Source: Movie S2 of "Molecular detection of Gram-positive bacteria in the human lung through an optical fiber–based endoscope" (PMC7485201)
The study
The authors made Merocy-Van, vancomycin linked to a red merocyanine dye designed to fluoresce in hydrophobic surroundings such as bacterial membrane, and test it as a no-wash imaging agent for Gram-positive bacteria, using a fiber endoscope that both delivers fluid and images.

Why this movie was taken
It is one of three donor-lung tests. In an explanted, ventilated human lung, S. aureus (Gram-positive) was instilled into the lower lobe; control lobes received P. aeruginosa (Gram-negative) or saline (which one is shown here is not stated). After 60 min the fiber was passed into the alveolar space and 1 µM Merocy-Van was instilled into the field of view in 5 × 100 µL doses. Top: control lobe; bottom: S. aureus lobe. Green is lung autofluorescence; red is the channel for activated Merocy-Van; the two are overlaid. "Baseline" marks imaging before probe. The square view is the fiber bundle, 450 µm across its diagonal. Captured at 8 frames per second; no clock or scale bar is evident.

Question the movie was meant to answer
How do the red and green signals in each lobe behave during probe instillation, and do the lobes differ?

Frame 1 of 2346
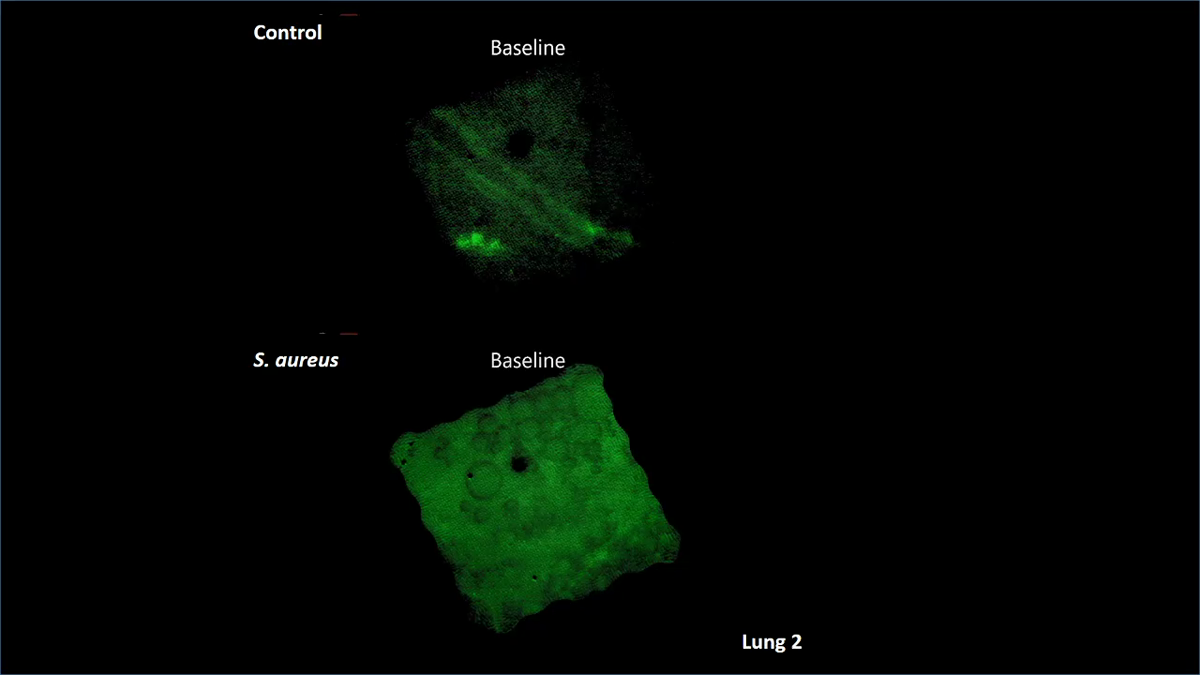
The distal human lung is a foam of air sacs roughly 200 µm across, with thin walls of epithelium and capillaries held up by elastin and collagen fibres that stretch and recoil with each breath. Elastin is known to dominate green autofluorescence here, with alveolar macrophages adding to it. The experiment adds S. aureus, whose Gram-positive wall exposes the D-Ala-D-Ala peptides that vancomycin binds. Merocy-Van should brighten once this docking brings its dye into the hydrophobic membrane. Gram-negative outer membranes largely exclude vancomycin, and saline supplies no added target, so either control should label weakly.

Both lobes are at baseline, and neither shows appreciable Merocy-Van-channel signal, as expected before probe arrives. The control lobe presents slanting autofluorescent strands, probably elastin in alveolar or small-airway walls, against dark, probably air-filled space; compact bright clumps near one edge could be folded elastin or macrophages. The S. aureus lobe glows diffusely, with rounded outlines up to about 50 µm wide. These are small for whole alveoli and probably are bubbles in surfactant-rich fluid, perhaps left by the bacterial instillation, though cells may contribute. Individual bacteria cannot be identified, and the lobes already differ in autofluorescence, so that difference cannot be attributed to the probe.

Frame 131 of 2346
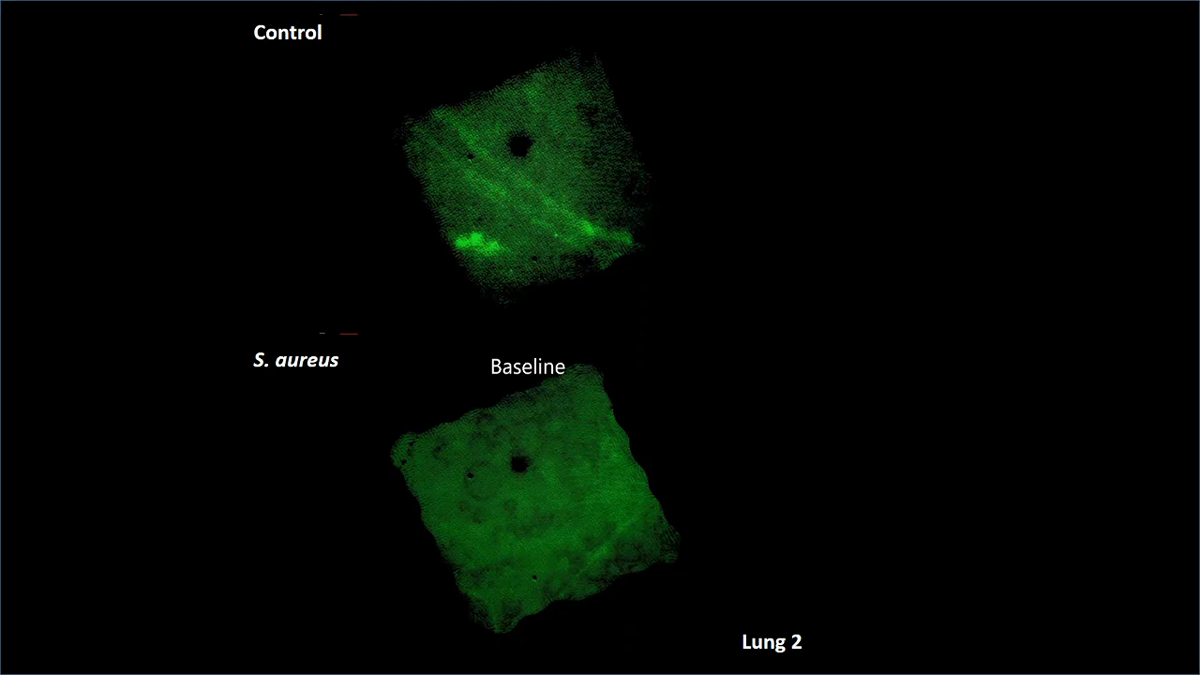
The distal airspaces shift against the fibre in both lobes during baseline, and neither has activated Merocy-Van. The S. aureus lobe dims by about a fifth over roughly 30 frames midway, and its rounded outlines fade without leaving: the larger ones, including the ring, keep their places. A foam that drained or burst would lose or rearrange its outlines, so the structures are probably only veiled or slightly out of focus as wall or fluid shifts. Such stability fits bubbles pinned in surfactant-rich fluid, but no longer rules out cells. An oblique strand, probably elastin, shows more clearly as the glow falls.

The control lobe keeps its strands and bright clumps in place, while the diffuse autofluorescence around them more than doubles and then partly falls back. The wall probably came closer or fluid improved its optical contact with the fibre; new fluorophore is unlikely. Both lobes' main changes came while still marked baseline, so autofluorescence varies without probe. The control lobe's baseline label has now gone, but nothing yet shows that probe has arrived. Intervals are given in frames, because the movie carries no clock and its playback rate need not equal the capture rate.

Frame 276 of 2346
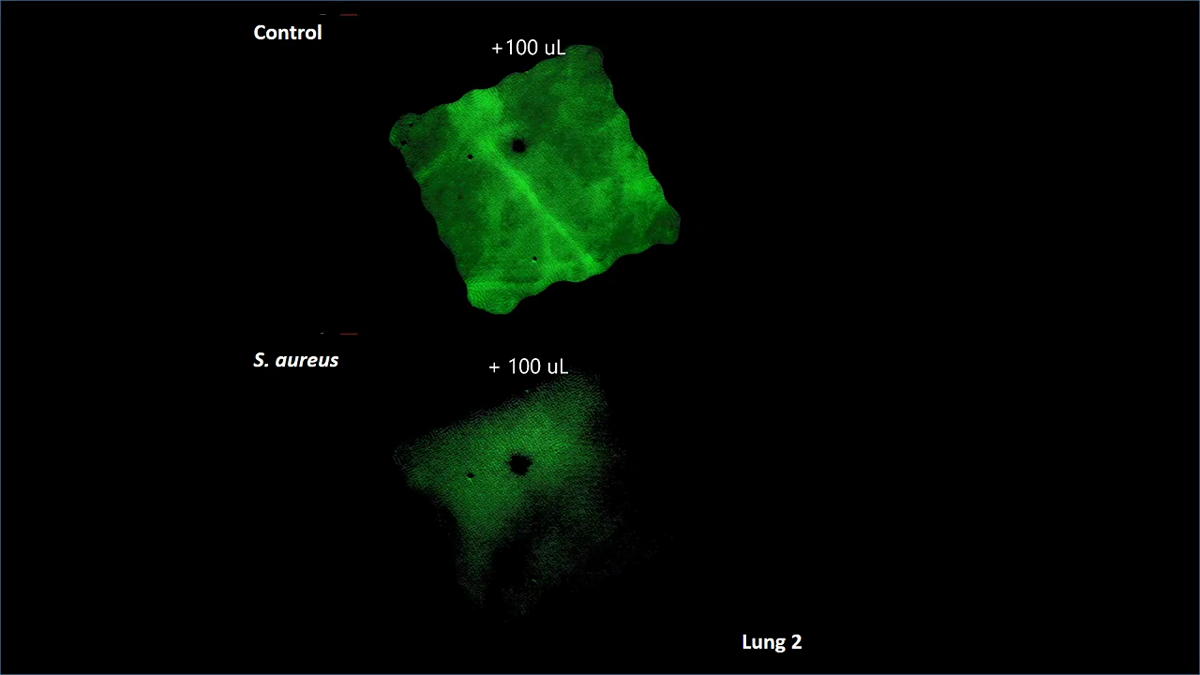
Both lobes pass from their baseline recording to one made with the first probe dose, and neither shows Merocy-Van signal. The control changes to a different piece of tissue between one stored frame and the next, in the gap between labels, so a new recording has started and the change does not show fluid displacing air. The new field holds a thicker, branching autofluorescent strand, probably elastin in a septum or small-airway wall, and sheet-like tissue across the view. It then barely moves, suggesting tissue pressed against the fibre.

The S. aureus lobe also switches recordings, but to the same field: its rounded outlines return in the same places, dimmer and in sharper contrast. They therefore survived from baseline. The real event comes later, within this recording. Over about 12 frames the view goes almost black, then a smooth glow returns with every outline gone, including the persistent ring. Instilled fluid probably swept the structures off the fibre face, which favours bubbles over cells fixed in tissue. Unbound probe should stay dim in water, so missing signal cannot show whether it has reached bacteria.

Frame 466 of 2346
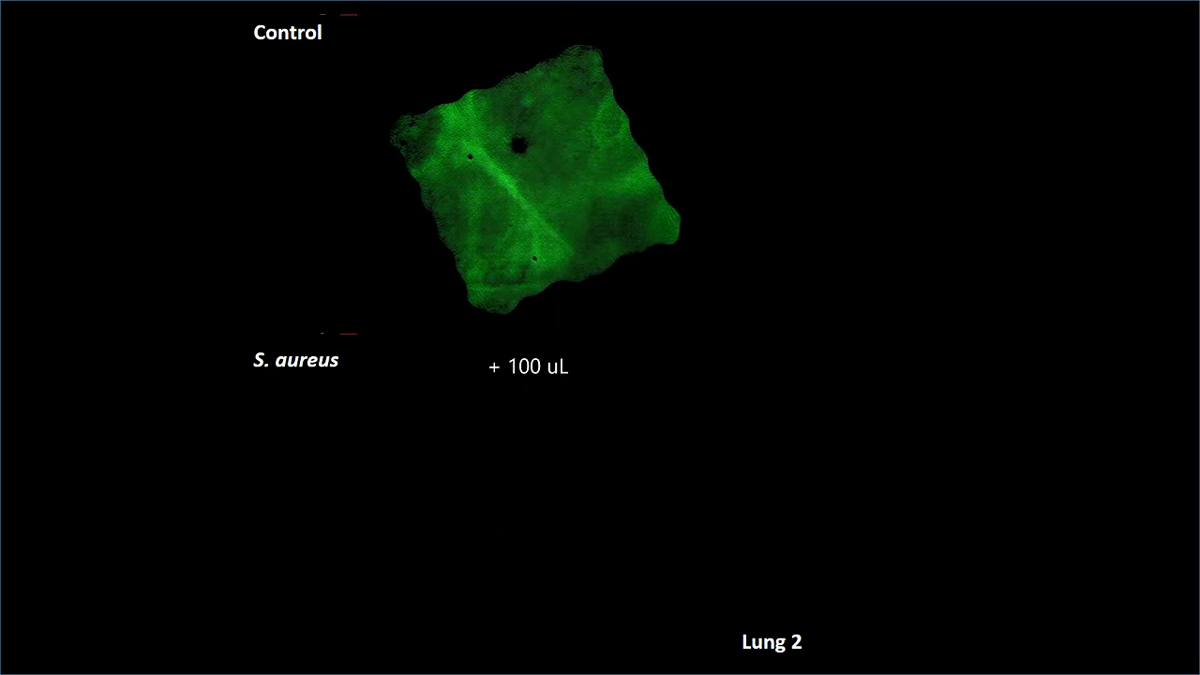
The S. aureus lobe loses all visible autofluorescence, probably because instilled fluid fills the airspace and pushes its elastin-rich wall beyond the fibre's shallow reach. The glow first brightens and spreads over about 20 frames, falls by about four-fifths in the next 45, fades more slowly toward one corner and is gone roughly 140 frames into the interval. That brief rise and uneven retreat argue against simple photobleaching, and 1 µM dye should absorb too little to darken the view. A drop in illumination or a detector change remains possible.

The control lobe keeps the same septal or small-airway strand. Its autofluorescence holds steady at first, drops by about a third over roughly 35 frames while its lower branches blur, then regains part of the loss and levels off. A fluid layer probably loosens the tight contact I inferred earlier and then thins again; bleaching alone would not reverse. Faint rounded outlines, about 50 µm across, appear near its margin, perhaps bubbles.

Neither lobe shows activated Merocy-Van; with no tissue visible in the S. aureus lobe, bacteria may simply lie out of range.

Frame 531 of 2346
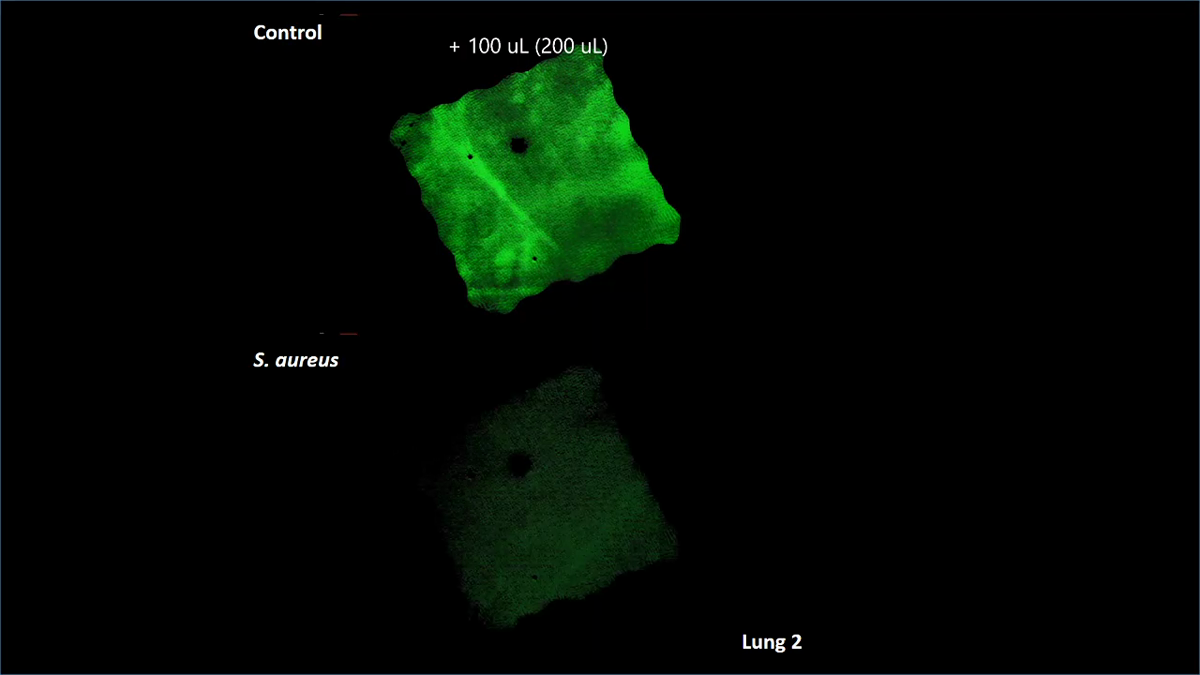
Both lobes pass to recordings made with the second dose, so this interval's two sudden changes are not tissue movements. The control lobe brightens by more than half between one stored frame and the next, in the gap between labels, with the same septal or small-airway strand in place. The wall is evidently better coupled than before, but how it got there was not filmed. The bubble-like outline at its margin is absent in the new recording, and compact bright patches, roughly 20-40 µm, are sharp beside the strand's lower end; these could be folded elastin or macrophages. Within the new recording its autofluorescence then holds nearly steady.

The S. aureus lobe stays completely dark for the rest of its first-dose recording, so the wall never comes back into range there. The second-dose recording opens with a faint, featureless glow, which shows that fluid drained or spread, or that the fibre was moved, some unrecorded time later.

Neither lobe shows activated Merocy-Van. Brighter tissue in the control lobe reflects optical contact rather than labelling, and the S. aureus lobe is still too poorly coupled to judge binding.

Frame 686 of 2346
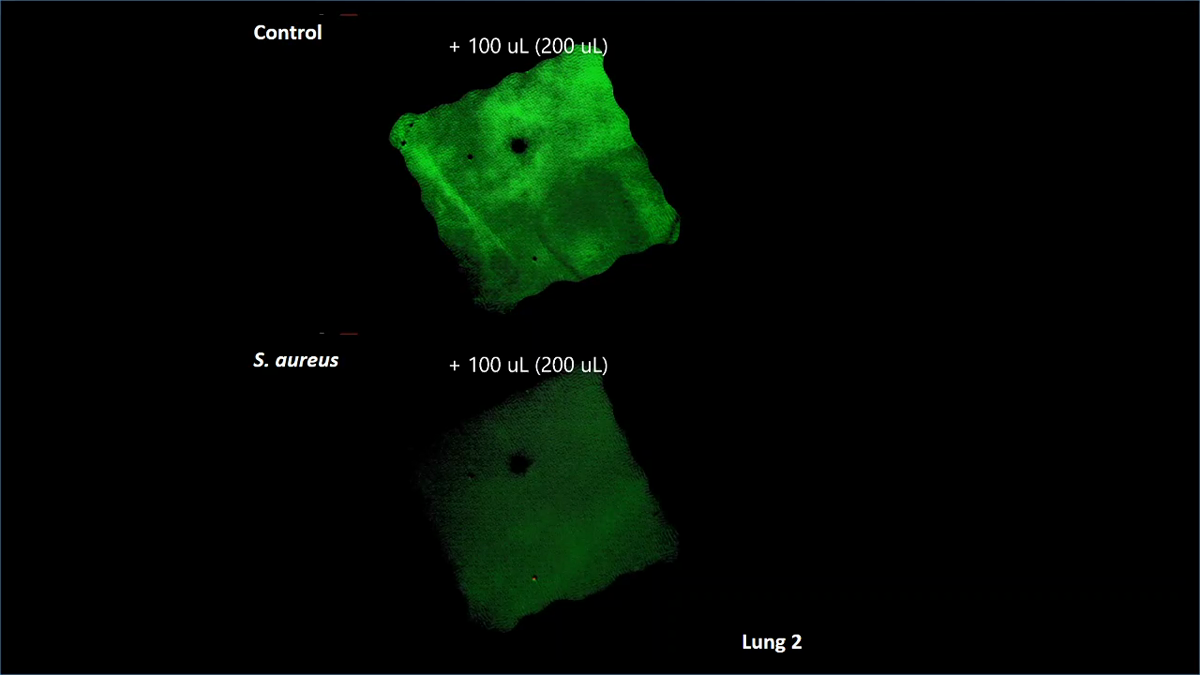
The control wall slides sideways against the fibre during the second dose, late in the interval. Its autofluorescence dips and recovers while the strand holds position, then over about 40 frames the strand moves roughly 50 µm and the compact patches beside it disappear. At the same time a smooth, dark-edged round outline, eventually about 200 µm across, spreads in from one corner. An alveolus is that size, but its elastin rim should glow, so a trapped air pocket flattening against wet tissue is more likely. Autofluorescence dims inside it and brightens elsewhere, probably as wall contact is redistributed.

The S. aureus lobe, now also labelled second dose, brightens by about two-thirds over some 85 frames, dips by about a third over the next 25, then recovers. It stays nearly featureless, so wall or fluid probably moves nearer and farther with ventilation or flow.

Neither lobe shows convincing Merocy-Van activation. A pinpoint in the probe channel of the S. aureus lobe coincides with a fixed fibre defect, so it cannot be counted as a bacterium.

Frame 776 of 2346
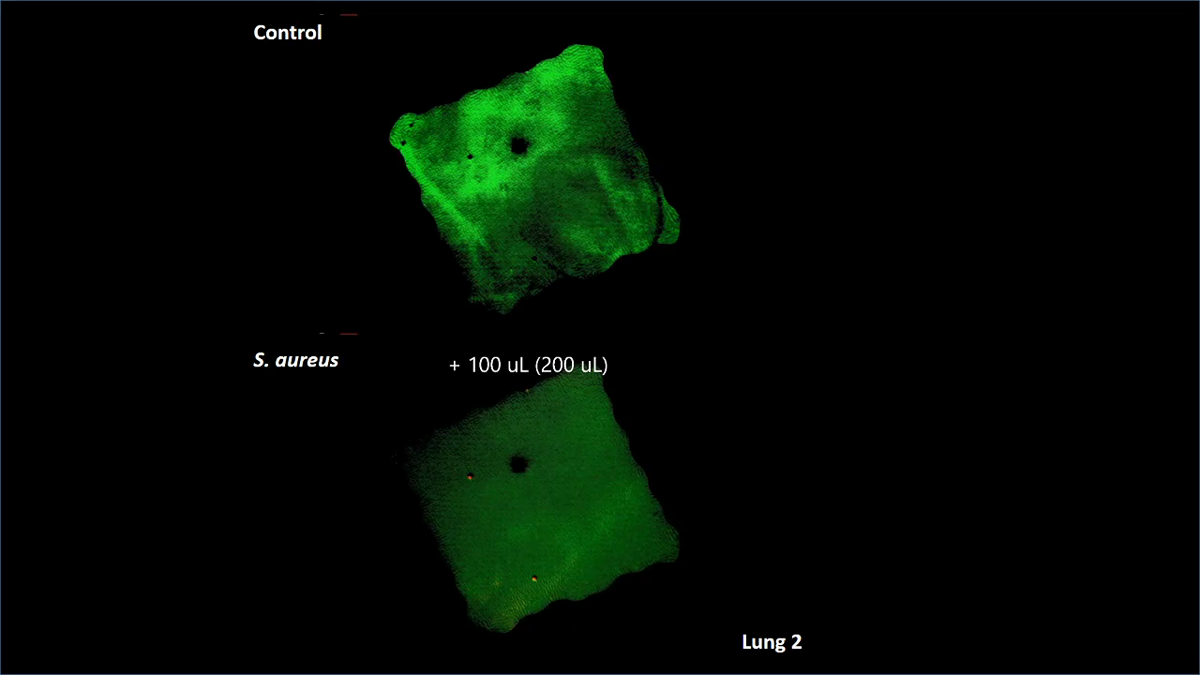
The S. aureus lobe may now be giving its first Merocy-Van signal. Its autofluorescence rises by about a quarter and a faint oblique band emerges, so wall or cell-containing fluid is probably nearing the fibre. Late in the interval a weak probe-channel tint mixes into the glow near one corner, and a second fixed fibre defect has gained a probe-channel pinpoint. The defects are not bacteria, but the tint could be dye inserting into S. aureus membranes. Nonspecific uptake by host membranes, or channel bleed-through, remains possible, although the brighter control lobe shows no comparable tint.

The control wall lifts away and returns. Its autofluorescence falls by about a third, mostly around the round outline, stays low for about 40 frames, then recovers with strand and outline in place, suggesting ventilation or pressure rather than bleaching. In the last few frames the picture switches to the next dose's recording, in which a strand and patchy tissue inside the outline are sharper. That sharpening was not filmed happening, but tissue seen within the outline keeps an alveolar opening or fold as a rival to my trapped-air reading.

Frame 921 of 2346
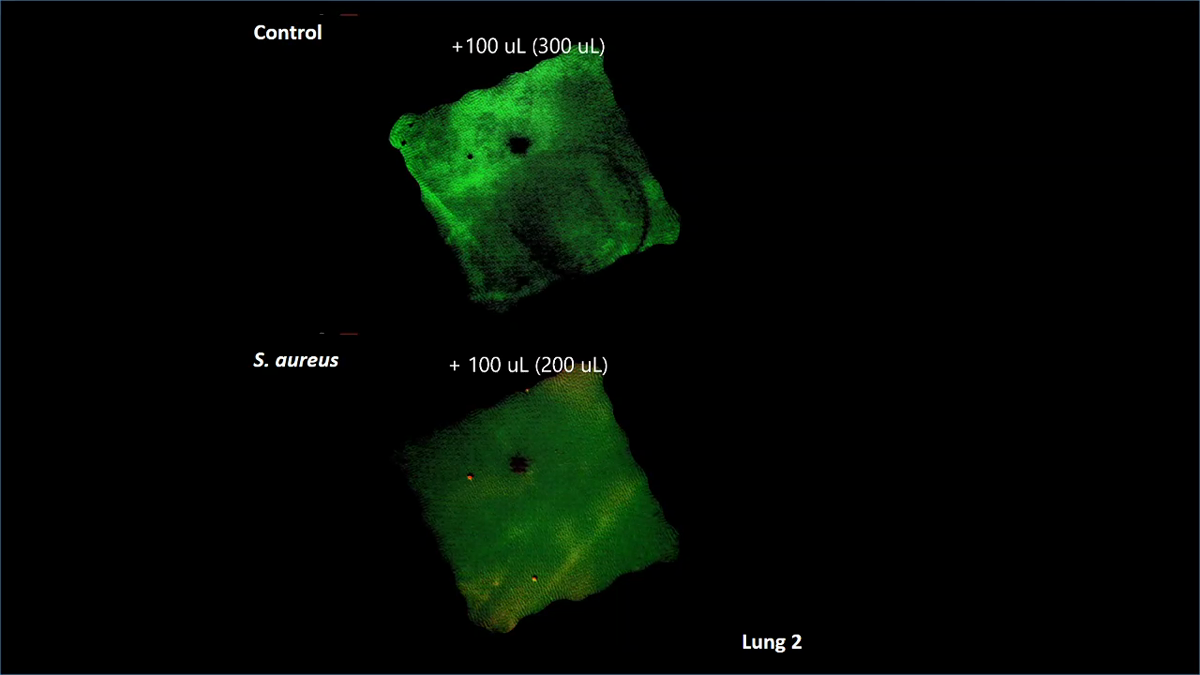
Merocy-Van activation is becoming convincing in the S. aureus lobe, upgrading my earlier "may". Its autofluorescence first dips and settles, then over about 75 frames probe signal builds along the oblique strand and in patches toward two corners before both signals ease. The strand's autofluorescence sharpens too, so wall or material on it is nearing the fibre, but probe signal roughly doubles while autofluorescence rises by half, and it keeps that gain when the glow falls back. This fits vancomycin docking on wall-adherent S. aureus and bringing its dye into membrane. Individual bacteria are not resolved, so dye held by elastin, host membranes or the fibre face remains possible.

The control lobe, in the recording made with its third dose, shows no probe signal even where its tissue is brighter, which argues against simple bleed-through. Its wall first presses closer, then loses about half its autofluorescence, mainly within the round outline, and partly recovers at the end. The fixed outline suggests a film or pocket changing thickness there, leaving trapped air or an alveolar opening unresolved.

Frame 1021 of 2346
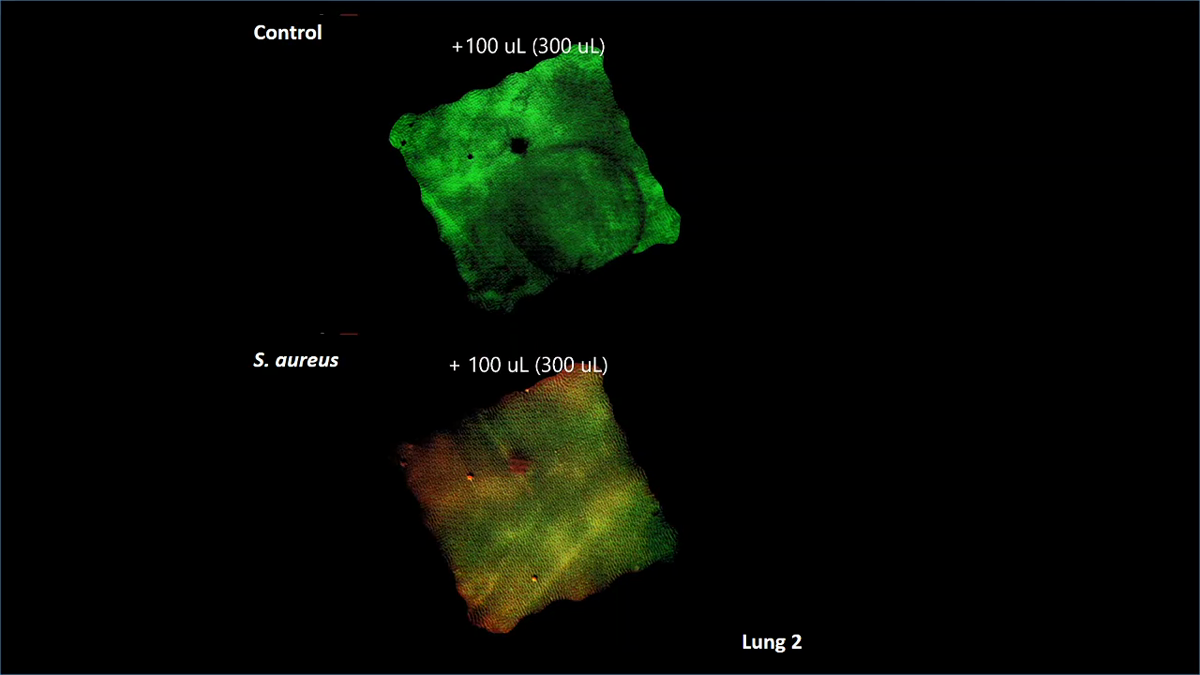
The S. aureus lobe now shows Merocy-Van signal across most of the view, but the step is a change of recording, not a burst of binding. Between one stored frame and the next, in the gap between labels, the second-dose recording gives way to the third-dose one: probe signal about triples while autofluorescence falls by about a quarter. The oblique strand lies in the same place, so this is the same tissue after an unrecorded delay. Dye could have accumulated in S. aureus membranes meanwhile, though altered display settings could add to the jump. Within the new recording both signals rise together by about half over some 60 frames, then ease, at a constant ratio, as better optical contact would produce. One corner has probe signal with little autofluorescence, which argues against bleed-through. But the dark fibre defect also takes on probe signal, so some is stray light or dye on the fibre face, and no single bacteria are resolved.

The control lobe, also labelled third dose, still shows no activation. Its wall regains contact around and inside the fixed outline over about 80 frames, then dims slightly, so better coupling alone does not produce probe signal.

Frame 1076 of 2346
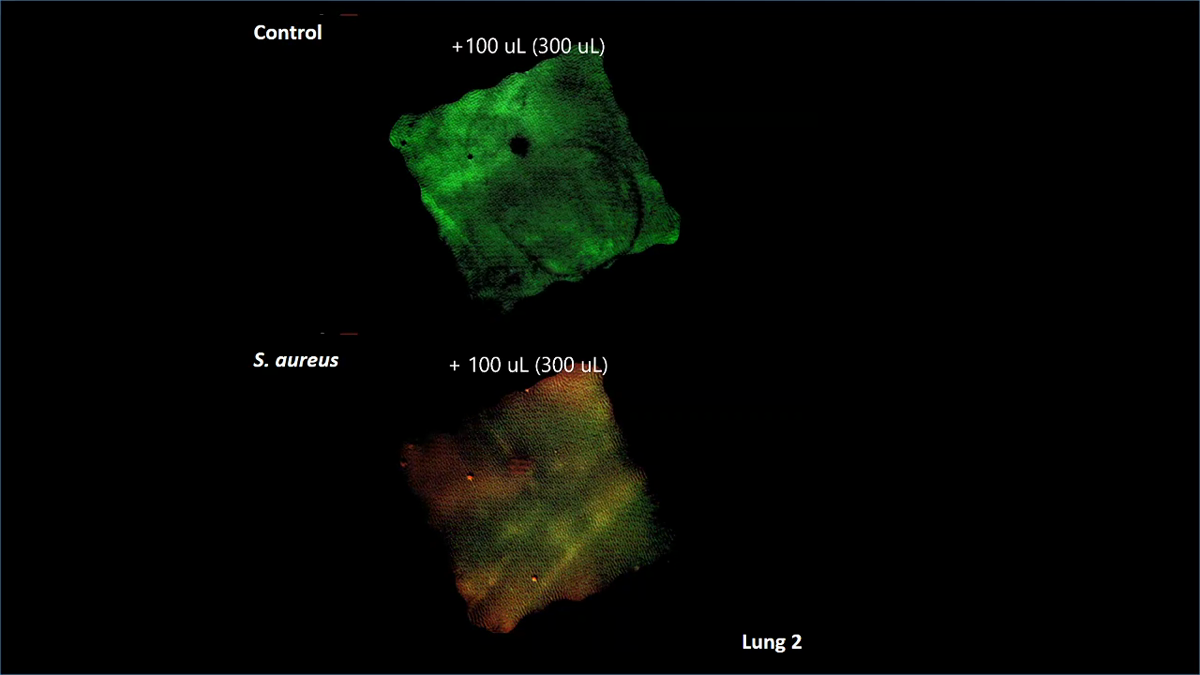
The control wall loses contact with the fibre and regains it while the S. aureus lobe keeps its Merocy-Van signal. Control autofluorescence drops by about half within some 15 frames, mostly around the round outline, stays low for about 35 frames, then begins to recover. It began to fall about 150 frames after its previous fall. Human lungs ventilated outside the body have been run at 12 breaths per minute (PMC9951616), which would match if the movie plays at about 30 frames per second, so this is probably one ventilator breath. While the wall is away, the outline's dark rim becomes a thin glowing arc and an inner strand shows. I had argued that an elastin rim should glow, so this favours an alveolar opening or fold, although a liquid-air edge could also redirect light. No probe signal appears in either state.

The S. aureus lobe dims by about a third in probe signal and nearly half in autofluorescence, then starts to recover, with its strand fixed. The wall probably recedes while dye-labelled bacteria, or dye on the fibre face, stay closer. The third dose has produced no further visible activation.

